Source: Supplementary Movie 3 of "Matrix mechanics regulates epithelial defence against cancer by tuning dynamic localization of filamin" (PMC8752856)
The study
The authors grow sheets of normal MDCK (dog kidney epithelial) cells mixed with cells expressing the oncogene HRasV12, on gels of different stiffness. They test whether stiffness affects removal of the HRasV12 cells, and study the actin-crosslinking protein filamin in the normal cells.

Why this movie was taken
It follows filamin in a live normal cell on soft matrix; Movie 4 is the stiff counterpart. The cell transiently expresses filamin tagged with mEos2, which converts from green to red under 405 nm light, and borders at least one HRasV12 cell. A point about halfway between the cell-cell interface and nucleus was stimulated with a 405 nm laser (25 loops), then green and red channels were imaged by confocal for 180 s. The file has 180 frames, so about 1 s each (inferred). One panel in a dark-purple-to-yellow intensity scale; the channel is not labelled, nor are nucleus, HRasV12 neighbour or stimulated point. White scale bar, length not stated for the movie (5 µm in the related figure).

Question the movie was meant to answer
How does the distribution of filamin signal in this cell change, if at all, after photoconversion?

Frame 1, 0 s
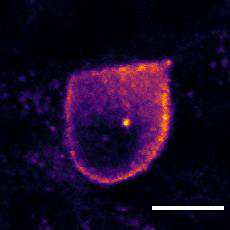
This is one normal MDCK cell in an epithelial sheet on soft gel, sharing at least one border with an HRasV12 cell. Its neighbours lack the tagged protein and are nearly dark, so the signal reports filamin in this cell alone. Filamin dimers crosslink actin filaments into networks and tether them to membrane proteins. In other cells, filamin exchanges between actin-bound and freely diffusing pools within seconds to minutes. In earlier work on epithelia, normal cells accumulated filamin at the border with transformed cells and helped push them out. Photoconverting mEos2 at one point marks a subset of molecules, testing whether they move to the interface, spread evenly or stay near the nucleus.

Filamin already lines the whole cortex, but unequally: it is densest along one lateral border and in patches on the adjoining straight edge, with more cytoplasmic signal near the corner between them. The large dim region is probably the nucleus, which largely excludes filamin. A compact focus at its margin could be a perinuclear cluster, an aggregate or the stimulated spot, though the last was aimed farther out. If this is the converted channel, marked filamin has already spread widely; if unconverted, this is the standing distribution. One frame cannot show direction of movement.

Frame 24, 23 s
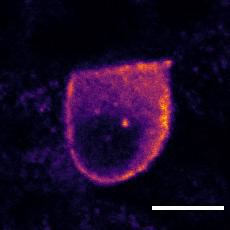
Filamin holds nearly the same distribution over these 23 s, with no net shift toward either border. The cortex stays lined and the same lateral border stays densest, its brightest patches flickering without building up. The cytoplasm near the corner also stays richer than the far side. Freely diffusing filamin would probably even out across a cell this small within seconds to tens of seconds, so this persistence suggests binding to a denser actin meshwork there, although uneven cell thickness in the optical section could contribute.

The clearest change is at the nuclear margin, where the compact focus dims, mostly after about 8 s, but stays small and nearly in place. It leaves no visible halo or trail toward the cortex, so it looks more like a cluster or aggregate than a pool of mobile converted filamin. Bleaching, slow release of molecules or a slight move out of focus could each explain the dimming; the cortex does not fade in parallel, which argues against uniform bleaching alone.

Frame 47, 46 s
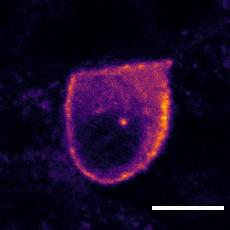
Filamin keeps its uneven cortical pattern through 46 s, with the strongest signal still along the same lateral border. That band looks slightly brighter and more continuous from about 34 s, while patches on the straight edge near the corner weaken a little. Under this, a slow shift is building: the cytoplasm near the corner has lost about a tenth of its signal since the start, more than the cell's small overall loss, while the cytoplasm between nucleus and dense border and the lower part of the opposite cortex gain about a tenth. This would fit filamin spreading gradually out of the corner region, but a slow change of shape or focus could do the same, and no front is visible. The cortex itself barely changes along the dense border, as expected if molecules exchange there without much net gain.

The compact focus at the nuclear margin dims further until about 38–42 s, then brightens again by 46 s without spreading. This partial recovery weakens bleaching or steady release as the explanation for the earlier dimming; slight movement through the focal plane is more likely. Its persistence fits a stable cluster or aggregate, and no filamin visibly streams from it toward the cortex.

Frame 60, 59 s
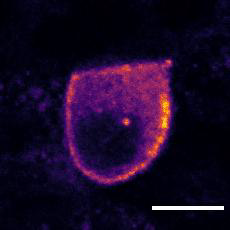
Filamin does not build up further at the border where it is densest, although the middle stretch of that border now stands out as a short, intense segment by 59 s. The stretch keeps much the same signal it had around 48–50 s. The contrast rises mainly because the cortex just below it, toward the rounded end, peaks near 48–52 s and is weaker and patchier from about 54 s. This could be filamin unbinding from, or actin rearranging in, the less dense stretch while the middle stretch retains its molecules; a slight tilt of the border in the optical section would look similar. Earlier swings along this border came and went, so the difference may not last, and nothing here shows active packing or contraction.

The cytoplasm near the corner remains richer than the far side but stays below its starting level, with no directed stream through it. The focus at the nuclear margin dims after 48 s, is weakest near 54 s and partly recovers by 59 s, shifting only slightly toward this border. It stays compact with no visible trail, so it still looks like a cluster rather than a supply for the cortex.

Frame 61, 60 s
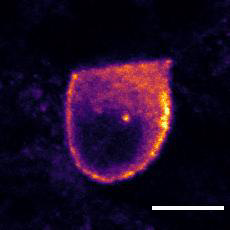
Filamin signal jumps through this cell between 59 and 60 s, by about a quarter overall, too fast and too widespread for synthesis or transport within one second. The cytoplasm between the nucleus and the corner gains most, by about 40%, the dense border by roughly 20–30% and the opposite cortex by somewhat over a tenth. The faint signal in neighbouring cells does not rise, which argues against stronger illumination or detection, and an encoding refresh would not add signal to one cell. The perinuclear focus also jumps slightly away from the nucleus, and the faint texture outside the cell changes more than between ordinary frames, so recording was probably interrupted here and the true gap may exceed one second.

A new round of photoconversion during that gap is the likeliest cause, although it cannot be seen directly. In the companion stiff-gel movie, a dark spot present at the start and mostly refilled reappears at this same point together with a jump in signal, as a repeated laser stimulus would produce. In the soft-gel cell the gain is steepest near the corner, between nucleus and border, about where the laser is said to have been aimed. A small focal shift during the pause probably contributes too. The jump therefore reports newly visible filamin rather than recruitment from elsewhere in the cell.

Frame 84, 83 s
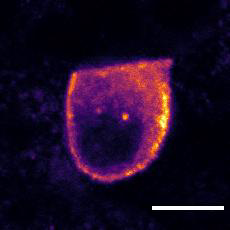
Filamin redistributes after the step at 60 s, mostly away from the cytoplasm near the corner. That cytoplasm loses about a tenth of its signal by 83 s, several times the cell's overall decline, while the upper part of the opposite cortex gains about as much or more and the cytoplasm between nucleus and dense border also brightens. The dense border itself neither gains nor loses clearly, although its middle stretch looks more continuous around 64–79 s and patchier again by 83 s. The shift is gradual, with no stream or advancing front.

Spread by diffusion from the corner region followed by binding to cortical actin would produce this, and it is what freshly converted molecules should do if they were marked near the corner. Gains at the opposite cortex show that such spread is not aimed at one border alone. A slow focal drift remains possible, but it would have to dim one cytoplasmic region while brightening another.

The persistent contrast between borders still suggests that they differ in filamin-binding actin. The compact focus loses contrast, lowest near 80 s, but stays in place, and a fainter spot persists farther along the nuclear margin. Two such spots fit perinuclear clusters or filamin on vesicles better than a single stimulated point.

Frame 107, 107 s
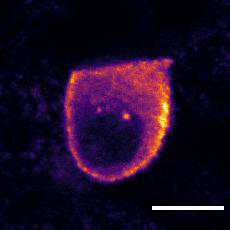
Filamin approaches a standing pattern through 107 s, with no net gain at the densest lateral border. The middle stretch of that border is the brightest part of the cell in nearly every frame of these 24 s, although its exact edges flicker. A denser local actin mesh that holds more filamin there looks plausible. Its outline is stable, so there is no sign that this border is visibly contracting or pushing on its neighbour.

The cytoplasm near the corner remains richer than the far side but keeps dimming slightly, while the upper part of the opposite cortex holds the gain it made after 60 s. The slowing of these changes fits marked molecules nearing a balance, with binding and release offsetting each other, if this is the converted channel. No front or stream crosses the cytoplasm.

Both perinuclear spots stay in place. The brighter one loses some contrast, and the fainter one weakens only modestly around 98–103 s before firming again by 107 s, as expected if separate small bodies move slightly through the focal plane.

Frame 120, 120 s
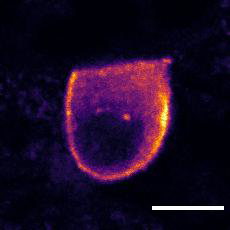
Filamin keeps its standing distribution through 120 s, with the middle stretch of the densest lateral border still holding the most. That segment looks slightly longer and more continuous at 120 s, but it was similarly extended at 111 s and patchier at 116 s, so this is not a clear gain. The cytoplasm near the corner is a little dimmer than at 107 s, while the upper part of the opposite lateral cortex looks slightly brighter. Filamin is therefore not visibly leaving the cytoplasm for one border alone.

The dense segment has now stayed in place for over half a minute, which strengthens the case for a locally richer actin mesh, probably with filamin binding and unbinding at similar rates. A thicker stretch of border in the optical section remains possible.

The main perinuclear focus dims after about 113 s and the fainter one stays weak, but neither moves toward the cortex, so they still behave like separate clusters or vesicle-associated filamin rather than a mobile supply.

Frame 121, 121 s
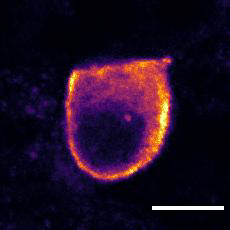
Filamin signal steps up again within one labelled second, by about a sixth over the whole cell, while neighbouring cells stay unchanged. The gain is shaped differently from the first: the straight edge and the rounded end rise by about a quarter to a third, and the cytoplasm beside the dense border by somewhat under a fifth. The middle of the dense border gains only about a tenth or less, the corner cytoplasm about 5%, and the upper opposite cortex shows no clear rise at this frame. No region shows a loss large enough to supply this, so it is not filamin moving from one side to the other.

The texture outside the cell again changes abruptly, so recording was probably interrupted a second time. The stiff-gel companion shows no step here, which argues against a periodic encoding effect. Another round of photoconversion, followed by unrecorded spread to the cortex, could raise mainly the cell edge. A focal shift must contribute, because the main perinuclear focus dims sharply and the fainter one disappears together, and both are too small to supply the gain. The jump therefore cannot be read as recruitment to the dense border, which gains less than other edges.

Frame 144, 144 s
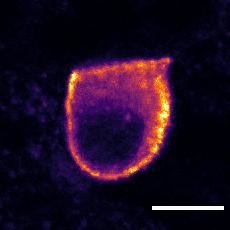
Filamin stays enriched at the same lateral border through 144 s. Its dense segment reaches farther along the cortex, toward the rounded end of the cell, around 122–127 s, then shortens again by 140 s, so this is not steady growth. The upper part of the opposite lateral cortex brightens further from about 125 s and holds most of that gain, so enrichment is not exclusive to one border.

The cytoplasm near the corner keeps its signal until about 138 s, then dims by around 5% and stays lower. The dense border does not gain in step with this loss, so filamin moving from that cytoplasm to this border is not shown; bleaching could account for much of it, as the whole cell fades by a few per cent. The persistence of both bright stretches makes locally denser filamin-binding actin plausible at each, with exchange hidden in total signal.

The perinuclear focus fluctuates, brightening briefly near 138 s and fading by 144 s, but stays in place, so it still shows no sign of supplying the border.

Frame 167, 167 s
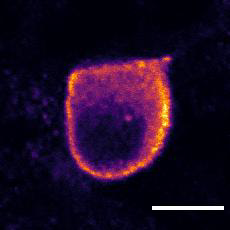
Filamin keeps its standing distribution through 167 s while the whole cell fades by a few per cent. The middle stretch of the densest border declines until about 160 s and partly recovers by 167 s; the part nearer the rounded end varies without a lasting change, and the upper part of the opposite cortex flickers and ends slightly dimmer. The cytoplasm near the corner does not recover the signal it lost around 140 s and continues down very slightly. With border and cytoplasm declining together, no transfer between them is needed: mild bleaching or slow focal drift is the simplest explanation, although some net unbinding could be hidden in it. The middle stretch still holds the most, consistent with exchange on a locally denser actin mesh.

The perinuclear focus brightens by 159 s and stays visible in place. This argues against its gradual loss and favours a persistent cluster or vesicle drifting through focus, although renewed filamin binding there is possible.

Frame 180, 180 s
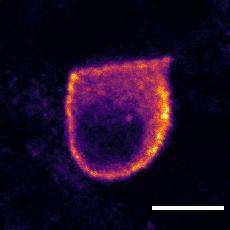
Filamin ends the movie still densest along the same lateral border, with the middle stretch brightest through most of this interval. By 180 s bright patches also lie above it and toward the rounded end, within the range of earlier fluctuations. The straight edge dims slightly, along with the cell as a whole, so this does not show filamin moving between borders. The perinuclear focus dims after about 173 s without moving, again more like a cluster than a supply.

Compared with 0 s, though, the balance between regions has changed. The cortex is brighter, by about a tenth at the dense middle stretch, about a quarter at the rounded end and a third to a half at the upper opposite cortex, while the cytoplasm near the corner is back at its starting level. Much of this came with the two steps, which were probably restarts with fresh conversion and some change of focus, but the gradual loss from the corner after 60 s with gain at the opposite cortex is real redistribution or slow defocus.

The persistent asymmetry is most simply explained by filamin retained on denser cortical actin, probably with continual exchange. If this is the converted channel and the dense border faces the HRasV12 cell, marked filamin is enriched at the interface, but not exclusively. This movie alone establishes neither condition, nor whether the molecules arrived by diffusion and capture or by directed transport.

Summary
Filamin crosslinks actin and, in other cells, cycles between free and actin-bound pools within seconds to minutes. In this normal MDCK cell it lines the whole cortex throughout, is densest along one lateral border, and is largely excluded from the probable nucleus. Its signal jumps at 60 s (about a quarter) and 121 s (about a sixth), while neighbouring cells stay unchanged. These jumps look like restarts of recording, probably with fresh photoconversion and some focal change, rather than transport or encoding; true times after 60 s are therefore uncertain. At the first jump the cytoplasm near the corner gains most. Over the next minute it loses about a sixth of its signal while the upper opposite cortex gains about as much and the dense border stays level, as expected if marked filamin spreads from near the corner and is captured by cortical actin. By 180 s the cortex is brighter than at 0 s, modestly at the dense border and more at the opposite cortex, while the corner cytoplasm is back near its starting level. The perinuclear focus fluctuates and ends faint.

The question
Partly. Filamin signal increases at the cortex relative to the corner cytoplasm, while the same lateral border stays densest (compare 0, 107, 121 and 180 s). Within one uninterrupted stretch, 60–120 s, signal leaves the corner cytoplasm and rises at the opposite cortex, so redistribution is likely but not exclusive to the densest border. No front or stream crosses the cytoplasm, which fits diffusion and capture without excluding directed transport. The displayed channel, stimulated point and HRasV12 neighbour are unmarked, and the first frame already shows filamin spread throughout the cell. The movie therefore cannot by itself show that photoconverted filamin moved to the interface. In the stiff-gel companion, Movie 4, signal instead concentrates around the nucleus, which would fit an effect of stiffness, but one cell on each gel cannot establish it.

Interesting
First, filamin at the densest border forms patches (59, 180 s) within a persistent band. These could be actin clusters under uneven tension. I am moderately sure of the band, less of individual patches. Co-imaging F-actin and myosin, with photobleaching recovery there and at the opposite border, would test whether retention differs.

Second, filamin brightens along the upper opposite cortex, gradually between 60 and 120 s and further after 125 s. Several cells may meet near its upper end, concentrating junctional tension and actin. The gain is fairly clear, its cause uncertain. A tricellular-junction marker, z-stacks and laser cutting could test this.

Third, a compact perinuclear focus is bright at 0 s and faint after 121 s, with a second spot that disappears at the same step. They could be vesicle-associated filamin or aggregates, since mEos2 can oligomerise. Their simultaneous loss points to a focal shift at that restart. I am confident they exist, unsure what they are. A monomeric tag, endogenous filamin staining, organelle markers and z-stacks would separate these.

